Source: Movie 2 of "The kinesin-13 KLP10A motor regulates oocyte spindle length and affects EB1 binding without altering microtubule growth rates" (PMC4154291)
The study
The authors lower KLP10A, a motor of the microtubule-disassembling kinesin-13 family, by RNAi or a P element mutation, and examine meiosis I spindles and microtubules in live oocytes.

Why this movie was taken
It belongs to the particle-tracking experiments on late stage 13 oocytes. It shows one meiosis I spindle, probably from a klp10A RNAi knockdown female. EB1-GFP (grey) labels microtubule plus ends and is used to follow microtubule growth. Images are contrast-enhanced. Tracking stacks were 60 frames at 1 s per frame, acquired at 0.100 µm per pixel; the scale in this file is not confirmed. There is a single image panel at top left; the grey band and black area around it are not data. No clock or scale bar is visible.

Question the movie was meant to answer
How do EB1-GFP particles behave over time in this spindle?

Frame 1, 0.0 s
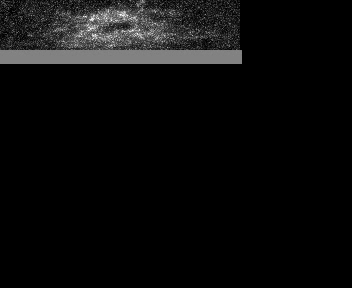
This oocyte is in meiosis I and has built an elongated spindle without centrosomes, with its microtubules organised around the chromosomes. In Drosophila oocytes generally, microtubules nucleate near the chromatin and within the spindle, then motors and crosslinkers bundle them and focus their minus ends into two poles. EB1-GFP binds the freshly added tubulin at growing plus ends, so it reports where microtubules are polymerising and loses its grip when growth stops. KLP10A, a kinesin-13, does not walk. It peels tubulin from microtubule ends, and if this is the knockdown female, as is likely, that brake is weakened. The experiment asks how growing ends then behave: where they appear, which way they run and how long they persist.

At this moment many plus ends seem to be growing throughout the central spindle. EB1-GFP is richest in bands flanking a narrow, EB1-poor core, probably the chromosome mass, which excludes microtubules, and thins along the spindle axis toward both ends. Neither end shows a sharply focused pole. EB1 can outline one, because half of the spindle in the paper's other one-minute recording, most likely the wild type, tapers to a narrow EB1-lined tip, but one spindle of each kind and one focal plane cannot tie the difference to KLP10A. Some bright patches are probably clustered plus ends on bundles, but at this noise level single comets are uncertain, and one frame cannot reveal growth direction or speed.

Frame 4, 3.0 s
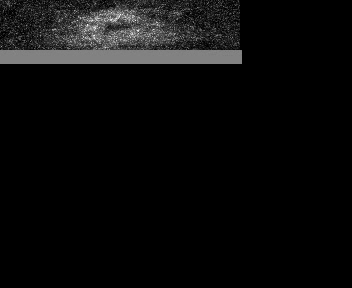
The spindle holds a steady architecture over these three seconds while its microtubule plus ends probably keep turning over inside it. The EB1-poor core stays in place through every frame, which rules out a chance noise gap and strengthens the reading that chromosomes fill it and exclude microtubules, though no DNA marker confirms this.

Around the core, EB1-GFP patches flicker and change shape, yet several near one end of the chromosome region reappear in roughly the same place. A lone growing end should advance noticeably in this time; EB1 comets in other Drosophila cells typically move a few tenths of a micrometre per second. The lingering patches are therefore more likely bundles where several plus ends overlap or succeed one another, or ends that have slowed, than single fast comets. The brightest patches on one flank look slightly weaker by 3 s, but the background dims by a similar fraction, so bleaching explains this better than loss of growing ends. I cannot follow any one end confidently, so growth direction remains open, as does any effect of reduced KLP10A.

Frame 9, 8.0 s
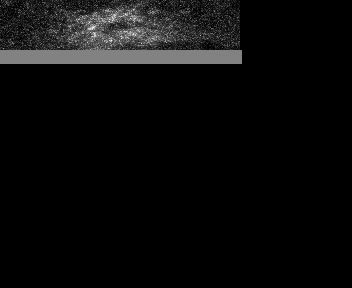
EB1-GFP gathers into a compact patch just beyond one end of the chromosome region, suggesting that several plus ends are growing there together or in quick succession. The site was already modestly bright at 3 s. From about 6 s it tightens into a short streak that stays in place through 8 s. A single end growing at typical Drosophila speeds would probably have shifted visibly in those two seconds, so this strengthens the case for repeated growth within a bundle over one travelling comet. Slow or stalled growth is also possible, as is an end moving through the focal plane, and weaker KLP10A activity could prolong growth at such a site, but this spindle alone cannot show that.

The band flanking the EB1-poor core keeps flickering without a traceable direction, while the core itself persists. The spindle therefore holds its layout as EB1 is redistributed locally within it.

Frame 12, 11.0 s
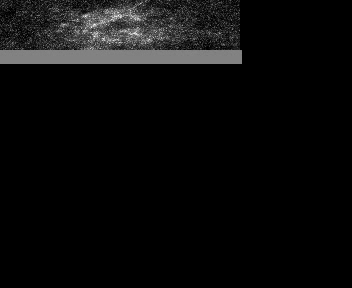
EB1-GFP now outlines what is probably a microtubule bundle along one flank of the chromosome region. The compact patch loosens by 9 s, when signal instead forms a broken oblique line from near that site to the bright flank. The line is patchier at 10 s and clearer at 11 s, with a spot close to the old patch. Loss and return of EB1 along much the same track fits successive plus ends growing within a shared bundle better than one stalled end, although focus shifts could contribute.

On the opposite flank, past the other end of the chromosomes, a growing end may be moving toward the equator. A compact spot that stood on the outer spindle at 7 s lies nearer the chromosomes at 8, 9 and 10 s and holds there at 11 s, having slanted in by roughly 0.7 µm if the acquisition scale applies. That is the first ordered run, although two ends lighting in turn could mimic it.

At 11 s a thin, straight streak extends obliquely outward from the bright flank. A similar streak stood in nearly the same place at 1 s, so a microtubule or small bundle probably projects from the spindle there and is relabelled by new growth, or drifts in and out of focus. Its appearance is not evidence that reduced KLP10A lengthened it. The EB1-poor core persists.

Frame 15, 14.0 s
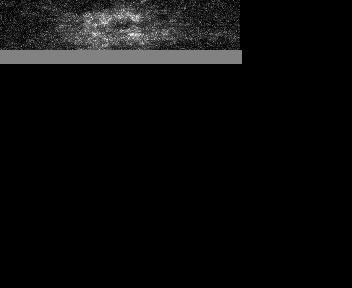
Growing plus ends may be moving in both directions, away from the chromosomes on one half of the spindle and toward them on the other. In the first half, a small, isolated EB1-GFP spot at 11 s shifts slightly farther from the chromosome region at 12 and 13 s, then fades into the background by 14 s. Its direction would fit growth toward the pole. Its loss could mean that growth paused or the end left focus, and three noisy positions do not establish a speed.

In the other half, the spot that had been slanting inward lies still closer to the equator at 12 and 13 s, then halts through 14 s. From 7 to 13 s it covers about 1.4 µm, near 0.2 µm per second if the acquisition scale applies, a plausible speed for one growing end. An end growing toward the equator is expected where a microtubule's minus end lies nearer the pole.

Beside the EB1-poor core, by contrast, a bright patch stays in place through all four frames, probably because several ends keep growing within one bundle there. On the opposite flank, the oblique line breaks into patches as EB1 redistributes.

The projecting streak fades at 12 s, leaving a spot near the edge of view at 13 and 14 s. EB1 may have moved outward along it, but refocusing is equally possible, so it is not evidence for longer microtubules after KLP10A loss.

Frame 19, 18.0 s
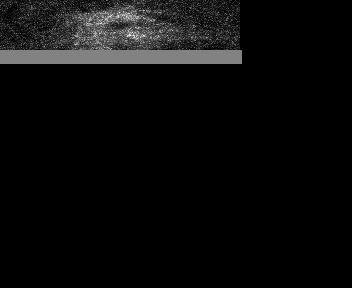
Spindle microtubules appear to bow around the chromosome region as a bundled arc, with plus ends still being renewed along it. EB1-GFP lines the inner edge of one flank in pieces from 15 s, and by 18 s it forms a thinner, more continuous curve that passes the EB1-poor core and slopes toward the spindle axis on both sides. That shape fits bundles deflected around a solid chromosome mass, although a slight focus change could also sharpen the curve.

On the opposite flank, the stationary patch beside the core persists through 18 s. EB1 molecules generally stay on a microtubule end only briefly, so lasting signal implies that new binding sites keep forming there, probably as several ends grow in turn. Farther along the spindle, another spot brightens at 15 s, then weakens and becomes diffuse by 18 s without travelling, so it gives no growth direction. Nothing here isolates an effect of reduced KLP10A.

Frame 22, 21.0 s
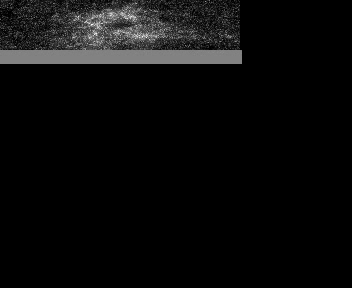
Plus ends near the chromosomes may now be growing toward one pole. The long-lived patch beside the EB1-poor core dims at 19 s. By 20 and 21 s its EB1-GFP lies slightly farther from the core, drawn into a streak running along the spindle axis. The patch that earlier seemed fixed is therefore not strictly stationary. Ends advancing within an axial bundle would produce this shift, but so would old ends losing EB1 while others start growing farther out, and no single comet connects the positions.

On the opposite flank, the smooth arc breaks into two patches by 21 s, so its EB1 was redistributed within seconds although the chromosome-shaped gap persisted. Just beyond one end of the gap, diffuse signal at 19 s tightens into a spot at 20 s, then spreads into several patches, probably a brief cluster of growing ends. A faint spot far out along the axis at 20 and 21 s barely moves, so it shows no growth direction. The KLP10A contribution remains unresolved.

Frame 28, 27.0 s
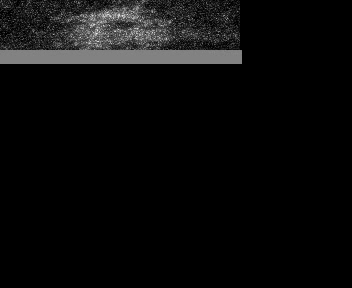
Plus ends on both flanks probably keep renewing, but growth beside the chromosomes is now less concentrated. The EB1-GFP streak that had moved away from the EB1-poor core does not advance steadily. Its brightest part stays in about the same place from 22 to 26 s, then spreads into a diffuse zone by 27 s. This weakens my suggestion at 21 s of poleward growth and favours shifting growth sites within a bundle, or blurring by a focus change.

On the opposite flank, the broad band persists and a thin tail of EB1 runs from it toward one pole, recognisable from about 23 to 27 s. A microtubule bundle with several growing ends could maintain such a tail, although no end can be followed along it. A bright spot on the other half of the spindle at 25 s has no convincing successor, so it gives neither speed nor direction.

The core persists despite these changes, and no KLP10A effect can be separated out.

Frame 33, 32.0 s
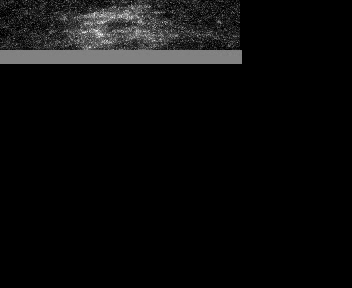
Microtubules at one end of the chromosome region appear to be organised into two bundles that diverge around the chromosomes, with growing ends renewed along both. On the broad-band flank, EB1-GFP marks an oblique path at the tapered end of the EB1-poor core: two spots at 28 s, a streak at 29 s, separated spots at 30 s, a weaker trace at 31 s and a line again at 32 s. The bright points shift back and forth instead of advancing, so several ends growing in turn along one bundle explain them better than a single comet.

On the opposite flank at this same tapered end, a site that has carried EB1 in nearly the same place since the start dims at 27–28 s, then brightens from 29 s and becomes an oblique streak by 31–32 s. It lies across the chromosomes from the axial streak that spread out at 27 s, so this is not that streak recovering. A spot so durable cannot be one comet, and probably marks a bundle where ends keep starting or pausing. The core looks somewhat broader by 32 s, but a small focus change could do this without chromosome movement. Neither growth direction nor a KLP10A effect is resolved.

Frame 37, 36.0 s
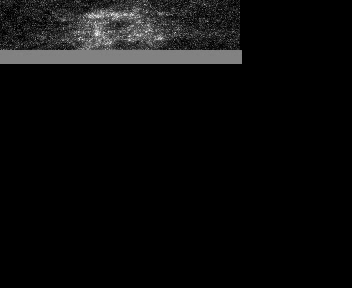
Growing plus ends have probably become concentrated at the durable site just beyond the tapered end of the chromosome region, while on the same flank past the other end a growing end seems to move poleward. At the durable site the oblique EB1-GFP streak of 32 s shortens at 33 s and condenses into a compact spot by 34 s, the brightest it has been, which barely shifts through 36 s. At typical EB1 comet speeds, a lone end would probably have moved noticeably along the spindle, so several ends growing in turn within a bundle remain the better explanation. Slowed ends, or a bundle tilted through the focal plane, could look similar. At 36 s the spot blurs across the axis, but one noisy frame does not show sideways growth.

Past the other end of the chromosomes, a second spot visible at 33 s is fainter and farther out at 34 s, then compact and brighter at 35 and 36 s, each time farther from the chromosomes. It covers roughly 0.8 µm in three seconds if the acquisition scale applies, as expected of a growing end. The opposite flank keeps its band, patchier along the axis by 36 s. The EB1-poor core remains but looks less distinct, perhaps through focus, so the broadening at 32 s was not sustained. No KLP10A effect can be separated out.

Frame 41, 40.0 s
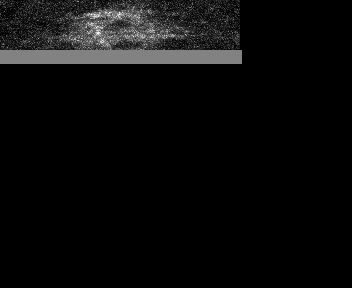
Growing plus ends probably now run away from the chromosomes toward one pole, the clearest directional sign so far. The EB1-GFP spot past the far end of the chromosome region, already moving outward since 33 s, barely advances at 37 s but lies farther out at 38 and again at 39 s. By 40 s it is replaced by a beaded line along the spindle axis reaching farther toward that pole. The ordered outward shift fits one or more ends growing within an axial bundle, while the beads suggest several ends along it. From 33 to 40 s the brightest point covers about 20 pixels, which averages near 0.25–0.3 µm per second if the acquisition scale applies, a speed plausible for a growing end. The steps are uneven, so successive ends or a bundle tilting into focus could also contribute.

Near the opposite end of the chromosomes, the compact patch stays beside the core, so growth there is still renewed locally. The EB1-poor core is distinct again, so its fading at 36 s was probably focus or noise. Longer growth would be plausible with less KLP10A, but one outward run cannot show it.

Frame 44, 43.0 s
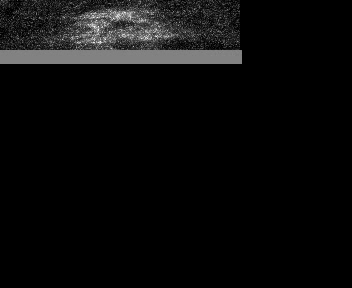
The outward run of growth ends within these seconds, with newer plus ends probably growing closer to the chromosomes on the same side. At 41 s the brightest bead is still at or slightly beyond its 40 s position, although the outermost beads are gone. From 42 s the line dims and its brightest point lies nearer the chromosomes. A brighter streak appears closer still at 42 s and spreads into a broad patch by 43 s. EB1 leaves an end within seconds when growth pauses or shrinkage begins, so outer ends stopping while others start inside the bundle would produce this inward shift. It need not mean that any end grew inward, and the bundle tilting out of focus could look similar. The run therefore lasted about eight seconds, from 33 to 41 s, before its signal was lost.

On the broad-band flank, EB1 fades toward one pole and gathers beside the persistent EB1-poor core. The patch beyond the core's opposite end stays put but loosens, so growth there is still being renewed. A run that stops argues against wholly unchecked growth, but this spindle alone cannot test the KLP10A effect.

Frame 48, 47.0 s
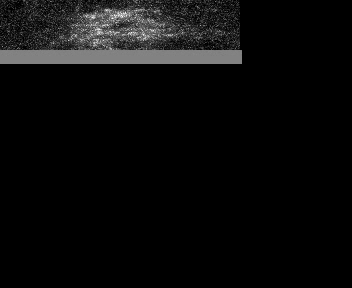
Plus ends are probably still growing at a fixed site in the outer axial bundle, so the inward shift I described at 43 s was partial. On the flank where the outward run occurred, an EB1-GFP spot lies on the bundle from 44 s, brightens by 46 s and becomes a short axial streak at 47 s. It drifts outward only slightly over these three seconds, less than a lone comet at typical speed should. Several ends growing in turn, or slow growth, fit better than one fast end.

By 47 s EB1 separates into thin, nearly parallel strands beside the chromosome gap and along the outer edge of the broad-band flank. These probably reveal several bundles wrapping the chromosomes, but they sharpen together within a second, which suggests better focus more than simultaneous new growth. The patch beyond the opposite end of the gap stays in place, as does the EB1-poor core. Growth therefore shifts locally while the spindle's layout holds, with no separable KLP10A effect.

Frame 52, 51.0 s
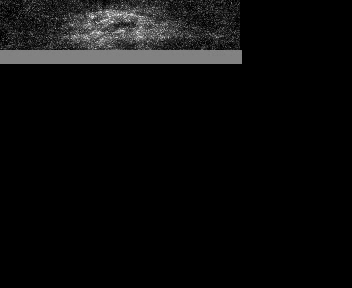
Growth in the outer axial bundle has probably stopped or thinned out, while EB1-GFP gathers across the blunt end of the chromosome region, opposite the tapered one. There the signal rises steadily from 48 s to 51 s and forms a short column spanning both flanks. More growing ends close to the chromosomes would do this, as would bundles there coming into focus.

The streak on the flank of the earlier outward run is still a line at 48 s, fades at 49 s and is only diffuse by 51 s. It fades without clearly moving outward, so those ends probably paused or began shrinking, although the bundle could have left focus.

On the broad-band flank, an oblique EB1 strand appears between the band and the EB1-poor core at 50 s and persists at 51 s, following the core's tapered end. Across from it, the compact patch of 49 s spreads into an oblique streak by 51 s, and a separate short streak brightens along the core's edge. The two diverging bundles seen at 32 s gain support. The core is darker and sharper from 50 s, so focus probably helps reveal them. The parallel strands of 47 s were already blurred at 48 s, which weakens them as evidence of separate bundles. No KLP10A effect can be separated out.

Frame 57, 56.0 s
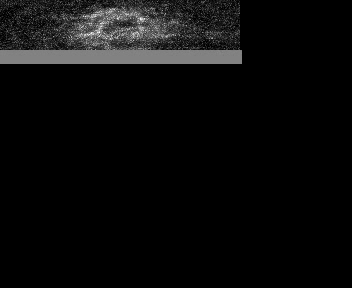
Plus ends probably keep growing in turn within the bundle just beyond the tapered end of the chromosome region. Its EB1-GFP patch tightens into a sharp axial streak at 53 s, shortens at 54 s and weakens at 55 s, when its signal lies farther from the chromosomes. By 56 s a longer line reaches both outward and back to the EB1-poor core. An end growing poleward could explain the outward part, but not the renewed signal behind it, so successive ends fit better.

At 56 s this line also bends around the tapered end of the core toward the broad-band flank. The two diverging bundles I described may therefore meet or cross there, though overlap in projection or a focus change could join them for one frame.

The column of EB1 across the blunt end keeps building to 53 s and falls back by 55 s, so that burst of growth, or of focus, lasted only several seconds. Beside the core, the short streak present since 51 s is brightest at 53 s and is largely gone by 56 s, without clearly travelling while bright. In the outer axial bundle, faint signal partly returns by 56 s, so its loss at 51 s was temporary. The KLP10A effect remains unresolved.

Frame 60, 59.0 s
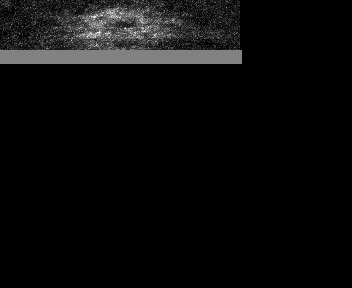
Plus ends probably keep growing in turn within the bundle just beyond the tapered end of the chromosome region. Its EB1-GFP stays beside that end throughout, but the long line of 56 s breaks up and becomes a broader, shorter patch by 59 s, without a traceable outward run. The curved link toward the broad-band flank is patchy at 57 and 58 s and lost by 59 s, so the 56 s view gives only weak support for the two bundles joining there.

In the outer axial bundle, EB1 gathers into a streak at 58 s and loosens at 59 s, consistent with brief renewed growth or a focus change. A streak at the spindle's outer edge at 58 s has no clear successor, so it shows no direction.

Over this minute, EB1 has redistributed within seconds while the flanking bands and EB1-poor core endured, suggesting a stable spindle built from continually growing microtubules. Its EB1 pattern shifted away from the chromosomes more than toward them in both halves, so poleward movement probably predominates. The layout was not perfectly fixed: beside the chromosomes, the flank opposite the broad band lost about half its EB1 along the outer margin during the first 40 s, through bundling, loss of growing ends or focus. Detecting a KLP10A effect would require comparing tracked ends across several knockdown and wild-type spindles.

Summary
This oocyte holds an acentrosomal meiosis I spindle in which microtubules probably keep growing while the overall layout stays steady. EB1-GFP binds newly added tubulin at plus ends, so its signal reports growth. It is richest in bands flanking an EB1-poor core, probably the chromosomes, and that arrangement lasts from 0 to 59 s, although EB1 thins along one outer margin beside the chromosomes during the first 40 s.

Within it, EB1 redistributes within seconds. A patch beyond the core's tapered end, present from the start, tightens by 8 s and loosens by 9 s. From 15 to 18 s EB1 lines an arc around the core, which breaks up by 21 s. A second site near the tapered end holds EB1 for almost the whole minute, dimming at 27–28 s and brightest at 34–36 s. A spot moves toward the equator at 7–13 s. In the outer axial bundle, EB1 moves poleward at 33–41 s, then retreats, returns, fades and partly recovers. EB1 builds across the blunt end from 48 to 53 s and falls back by 55 s. Successive ends growing within bundles explain most of this, although focus changes contribute.

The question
Partly answered. EB1-GFP particles mostly appear, linger for a few seconds near one place, then fade or spread, and signal often returns along the same track. A few move in order, in both directions. The best poleward run covers about 2 µm at 33–41 s, near 0.25 µm per second, and a weaker one occurs at 11–13 s. The best equatorward run covers about 1.4 µm at 7–13 s, near 0.2 µm per second. These sizes assume the acquisition scale. Across the whole minute the EB1 pattern shifts outward more than inward in both spindle halves, clearly on the tapered-end side and less securely on the other. Poleward growth would do this, and movement of the microtubules themselves could add to it. Noise, overlapping ends and focus shifts still hide most individual comets and their lifetimes. The paper's other one-minute recording, most likely the wild type, shows no such outward bias, but one spindle of each kind, in different planes, cannot reveal what KLP10A does.

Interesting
1. One site beside the core's tapered end carries EB1 in nearly every frame and creeps only with the spindle. Local nucleation or repeated rescue could renew ends there. In Drosophila oocytes, Subito recruits γ-tubulin at the spindle equator while augmin does so at the poles [PMC6168254], so Subito is the likelier nucleator this close to the chromosomes. Persistence is fairly certain, its cause is not. Faster imaging through several focal planes, with Subito or augmin depleted, would test this.

2. EB1 tracks diverge around the core (18, 32 and 51 s), suggesting lateral bundles that wrap the chromosomes. I am fairly confident of the EB1-poor core, less so of separate bundles. Imaging EB1 with tubulin and histone markers in three dimensions would show whether chromosomes fill the core and bundles enclose them.

3. A thin streak projects obliquely from nearly the same part of one flank at 1 s and again at 11 s. It could be a microtubule reaching into the cytoplasm whose growth is renewed, rather than a single brief event. Confidence is low, since focus could explain both. Tubulin imaging in thin stacks, counting projections in control and KLP10A-depleted oocytes, would test whether they are real and depend on KLP10A.

